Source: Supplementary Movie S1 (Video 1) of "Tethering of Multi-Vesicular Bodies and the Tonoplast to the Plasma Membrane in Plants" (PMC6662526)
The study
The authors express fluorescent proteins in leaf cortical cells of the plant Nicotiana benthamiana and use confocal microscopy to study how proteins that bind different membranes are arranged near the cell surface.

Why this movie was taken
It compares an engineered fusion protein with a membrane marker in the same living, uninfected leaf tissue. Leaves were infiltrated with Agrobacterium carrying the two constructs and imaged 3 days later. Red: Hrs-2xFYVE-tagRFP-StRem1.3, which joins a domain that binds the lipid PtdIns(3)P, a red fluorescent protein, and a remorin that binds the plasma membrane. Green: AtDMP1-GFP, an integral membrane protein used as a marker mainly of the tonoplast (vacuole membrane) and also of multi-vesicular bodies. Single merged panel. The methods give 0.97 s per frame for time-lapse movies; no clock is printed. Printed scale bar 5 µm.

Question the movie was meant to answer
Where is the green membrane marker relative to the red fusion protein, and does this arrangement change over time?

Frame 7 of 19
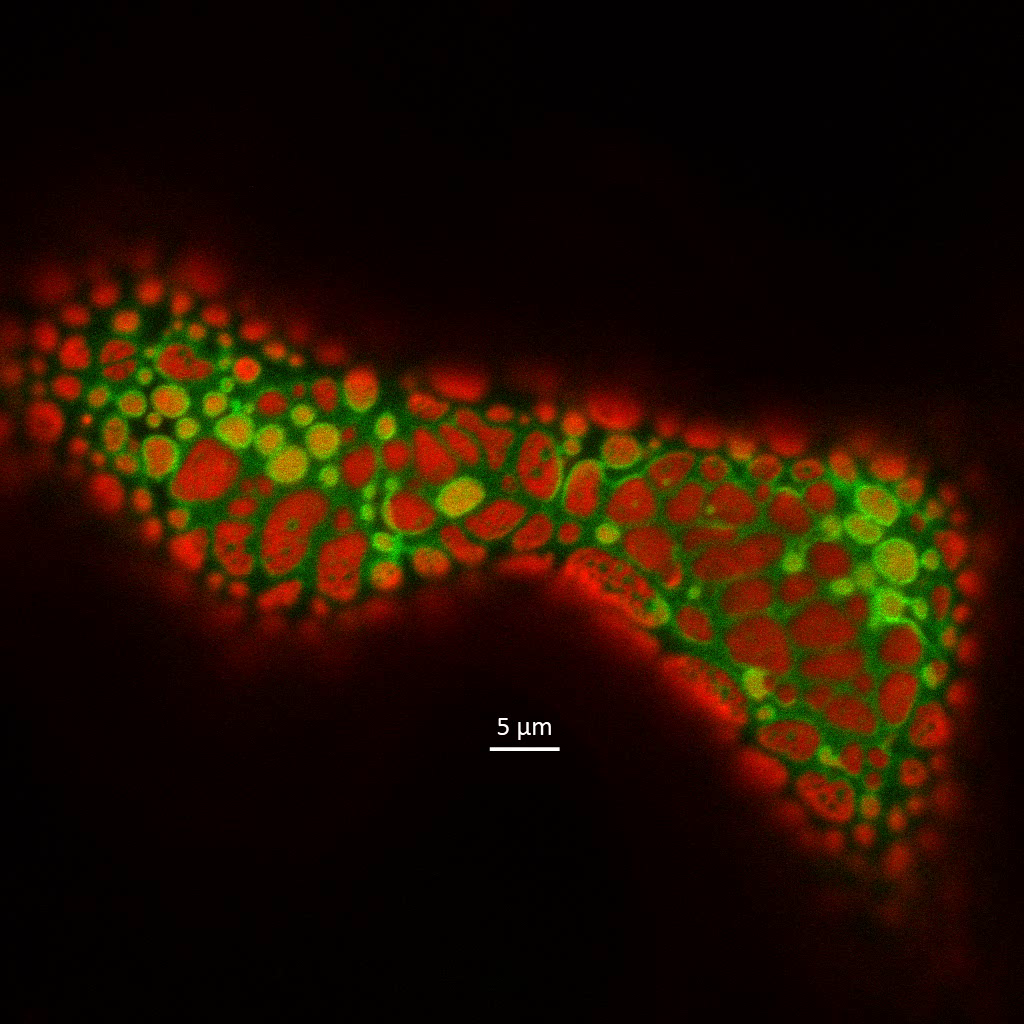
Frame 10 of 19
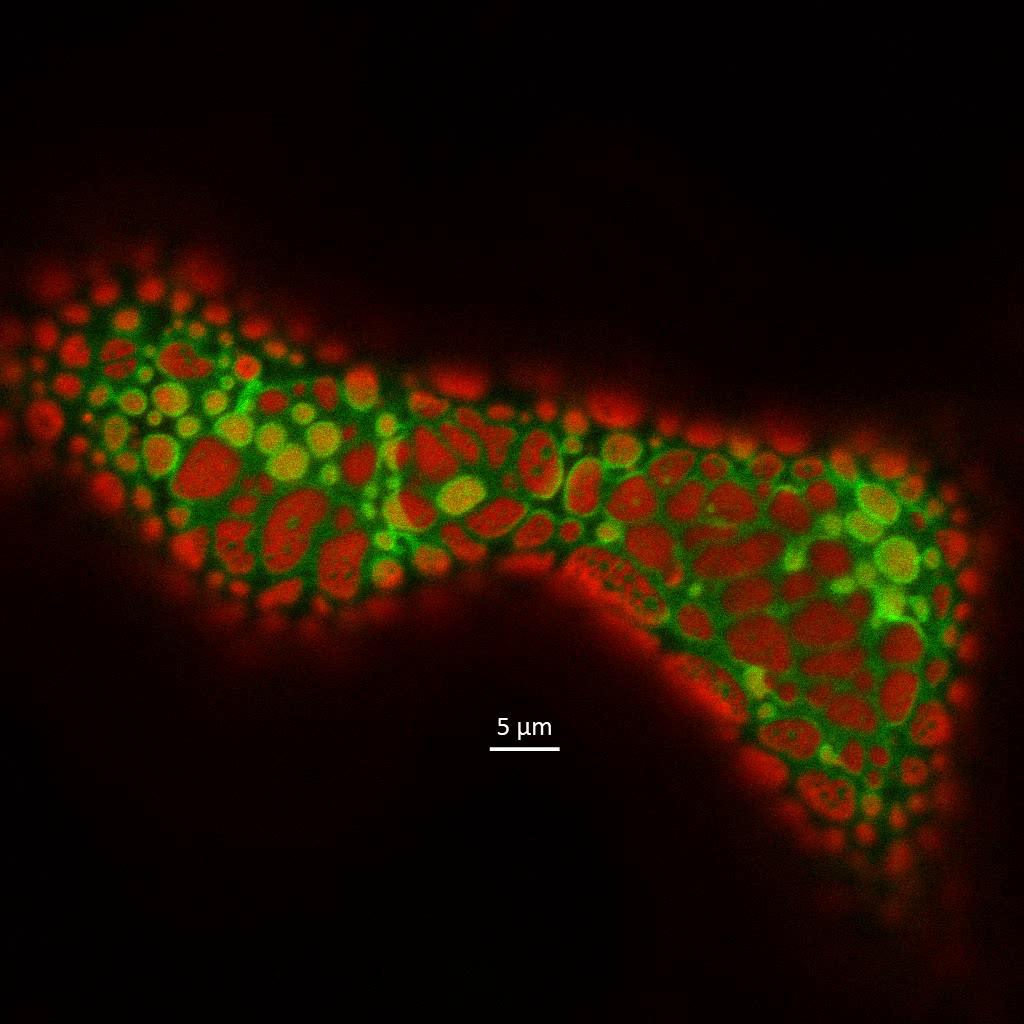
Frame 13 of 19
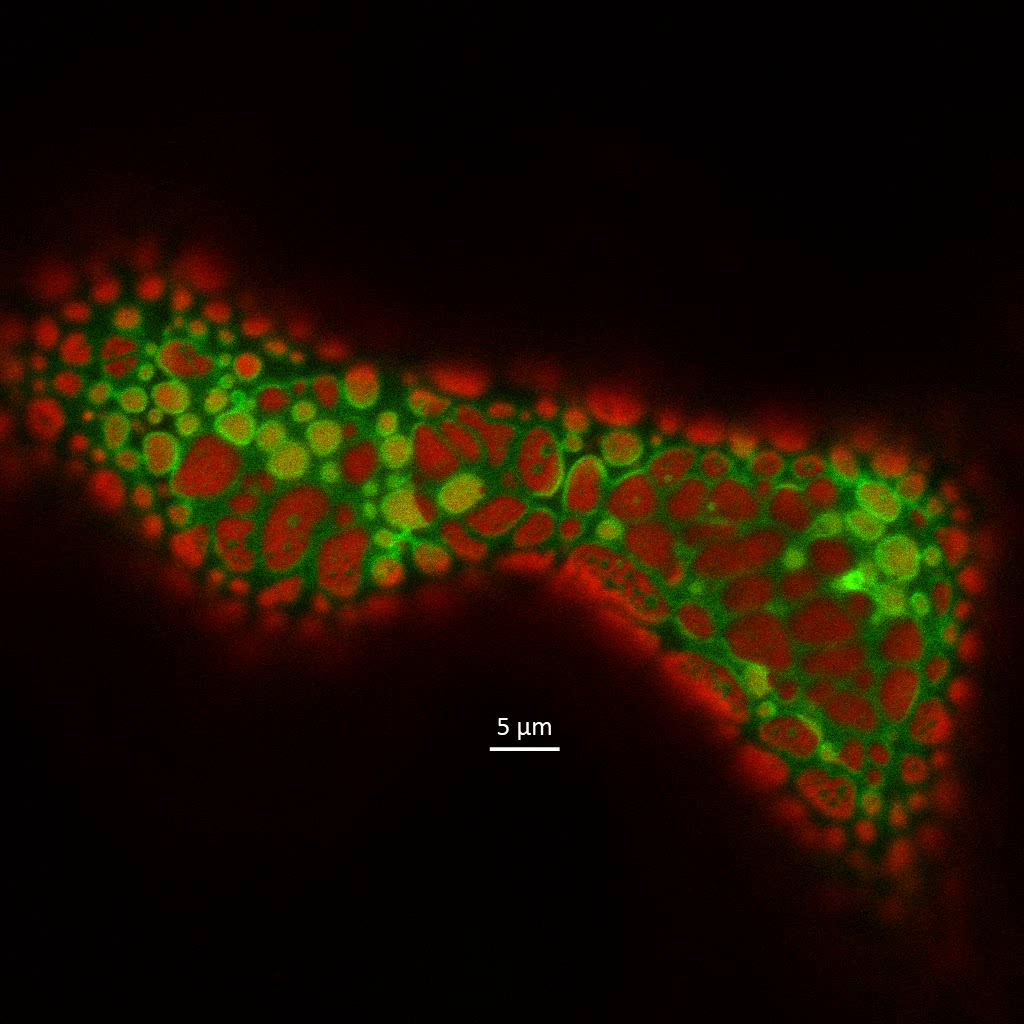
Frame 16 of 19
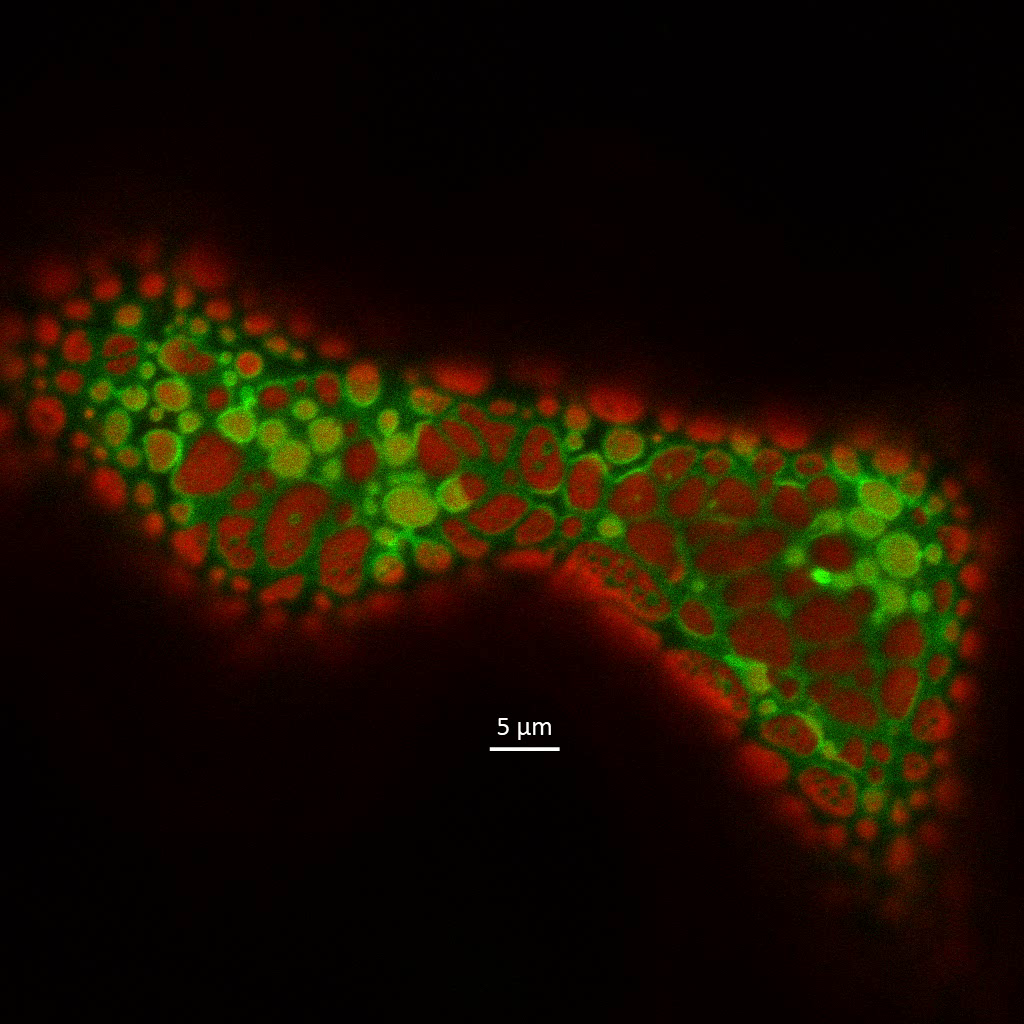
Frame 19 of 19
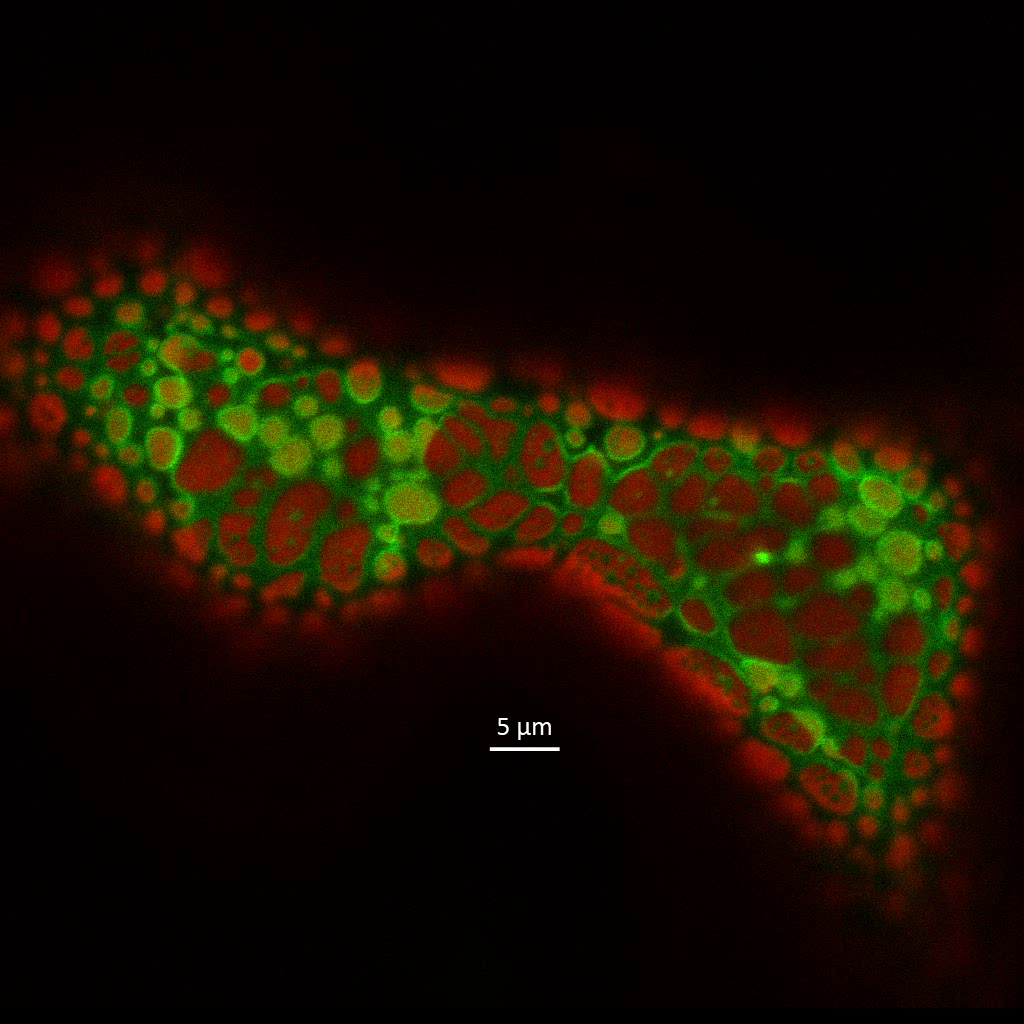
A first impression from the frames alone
Labelling fronts in separate domains converge on one common border between AtDMP1-rich and AtDMP1-poor territories. In the frames, AtDMP1 advances across the patch and small neighbour away from the double-labelled side (frames 8-16), then starts into the next domain (to frame 19). The oval on the far side loses AtDMP1 (frames 13-18), and a small domain below it also appears to turn fusion-only at about frame 17. By frame 19 double-labelled domains lie on one side and fusion-only ones on the other, with a fairly smooth border that has mostly moved into lanes. Inference: two large inner compartments or membrane phases may meet under many platforms, and their shared edge shortens and pins in lanes where no tether holds it. Exchange would then be territorial, not a set of independent vesicle dockings.

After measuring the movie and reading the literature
Marker fronts cross patches; no single shrinking border
In one leaf cell, a green membrane marker sweeps into or out of a few neighbouring fixed red patches as sharp moving fronts, but other patches in the same cell flip singly, and the movie does not show one shared border that shortens.

The decisive test for two inner compartments, a fast z-stack with lumen and cytosol markers, cannot be run on this file. The pixel tests that can be run mostly go against a single shrinking border.

In this one cell the red fusion protein forms fixed platforms at the cell surface. The green marker AtDMP1 is either high or low under most of them (two peaks), with nearly equal red on both sides of a divided platform. What lies beneath therefore changes while the tether stays.

The reported local sequence is seen. AtDMP1 fills the divided patch by frame 16 and its small neighbour by frame 11, then starts into the next domain. The oval empties between frames 13 and 18, and a small domain near the edge loses green at step 16-17. Bleaching and drift do not explain this. The clean final border is not confirmed: poor domains remain on the rich side and a rich one on the poor side. The first reader also missed that patch and neighbour had lost green together in step 6-7 before regaining it.

Rich platforms are grouped beyond chance at all four frames tested, so regions exist. Yet unlike-neighbour pairs rise from 85 to 99 rather than fall, and 6 of 10 full switches go against the local majority. Four of nine changers flip almost wholly in one step. Changers lie on rich/poor edges in 7 of 9 cases against 50% expected, a weak excess. They are not clustered (P 0.36). Local front length goes from 68 to 26, back to 67 and again to 26 px.

The joint retreat is one event in two of 165 domains. Apart from that step the two do not change together (correlation -0.05), and far-apart domains also change in one step by coincidence. One membrane under both is possible, not shown.

The likeliest account is the authors' own with moving edges: AtDMP1-bright membranes slide under or leave platforms that otherwise hold the tonoplast. Figure 3B shows this same cell and marks both opposite conversions; Figure 4 supports different cytosol access in other cells. Mechanism and identity are untested here; AtDMP1 itself produces sheets, bulbs and ER cisternae in this plant. S2 and S3 lack time, so repeat cannot be judged. Figure times and Methods frame rate disagree, so no speeds in seconds are given. What is new is descriptive and small.

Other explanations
1. One shared border between two large compartments or phases that shortens and pins in lanes (about 10%). For: grouping; in-domain front length 68 to 26 px; changers lay on a rich/poor edge in 7 of 9 (7 of 8 without partial domain 151) against 50% of all domains, a weak post hoc excess. Against: unlike-neighbour pairs rise from 85 to 99; of 10 full switches with neighbour counts, 6 go against the local majority (35 and 36 lose with 5 of 6 rich neighbours, 96 loses with 5 of 7, 65 gains with 1 of 4, 110 with 0 of 5, 154 with 1 of 5), 3 go with it, 1 is a tie. The oval begins with 0 of 6 rich neighbours. Its bright path to the left group appears only at the lowest of 3 thresholds, in 2 of 5 frames. Deciding z-stack cannot be run.
2. Independent vesicle dockings only (about 20%). For: four one-step flips, no significant clustering of changers. Against: grouping; fronts; one joint loss in two neighbours.
3. Phase separation within one tonoplast (about 5%). For: two levels, sharp fronts. Against: isolated flips; soluble GFP differs between patch classes in Fig 4A, in other cells.
4. AtDMP1-induced sheets, bulbs or cisternal ER as the bright layer instead of MVBs (about 35%, a variant inside the best explanation). For: AtDMP1-eGFP makes these in N. benthamiana at 2-5 days. Not tested here: no ER marker.
5. Bleaching, drift or focus artefact (under 3%): controls in observation_details.

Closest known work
Nearest: PMC6662526 (opened, passages and figures): same cell and same conversions, explained as MVB versus tonoplast tethering. Left as new: only the frame-level description (creeping front, one joint one-step retreat, neighbour statistics).
PMC3438137 (opened, passages): AtDMP1-eGFP causes ER cisternae, bulbs, tubules and vacuolar sheets in tobacco, TPK1 being excluded from some areas; no tether patches or fronts.
PMC4411111 (opened, passages): bulbs and sheets are dynamic and multilayered; no PM tethers.
PMC6547045 (opened, passages): static ER-PM tether puncta over moving ER; different organelle.
PMC7349313, PMC8433588, PMC8431560 (abstracts only): yeast vacuole domains; droplet wetting of plant tonoplast; SAUL1 PM patches.

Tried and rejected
All that went against a coupled or shared-border reading:
- Rates of 65 and 96 correlate at 0.80, but -0.05 without step 6-7; 96 versus 84 is -0.07, so no trade of area.
- Coincidence also occurs far apart: distant domain 35 flips in the same step (16-17) as 84 and 120 fall, about 300 px away. In step 6-7 domain 22 gains (+29) while 65 and 96 lose. Same-step change alone is therefore weak evidence of coupling.
- Changers are not clustered: median nearest-neighbour distance 83 vs 95 px, P 0.36.
- 6 of 10 full switches oppose the local majority; unlike pairs rise 85 to 99.
- Oval-to-left bright path depends on threshold.
- S3 rim contrast versus cytosol: rho -0.17, -0.05, -0.06; no positive control, so inconclusive.
Correction: domain 151 never passes half-rich (maximum 0.48), so it is not counted as a full switch.
Limits: one threshold (90) for state; generous neighbour definition. Three scripts failed on import or syntax.

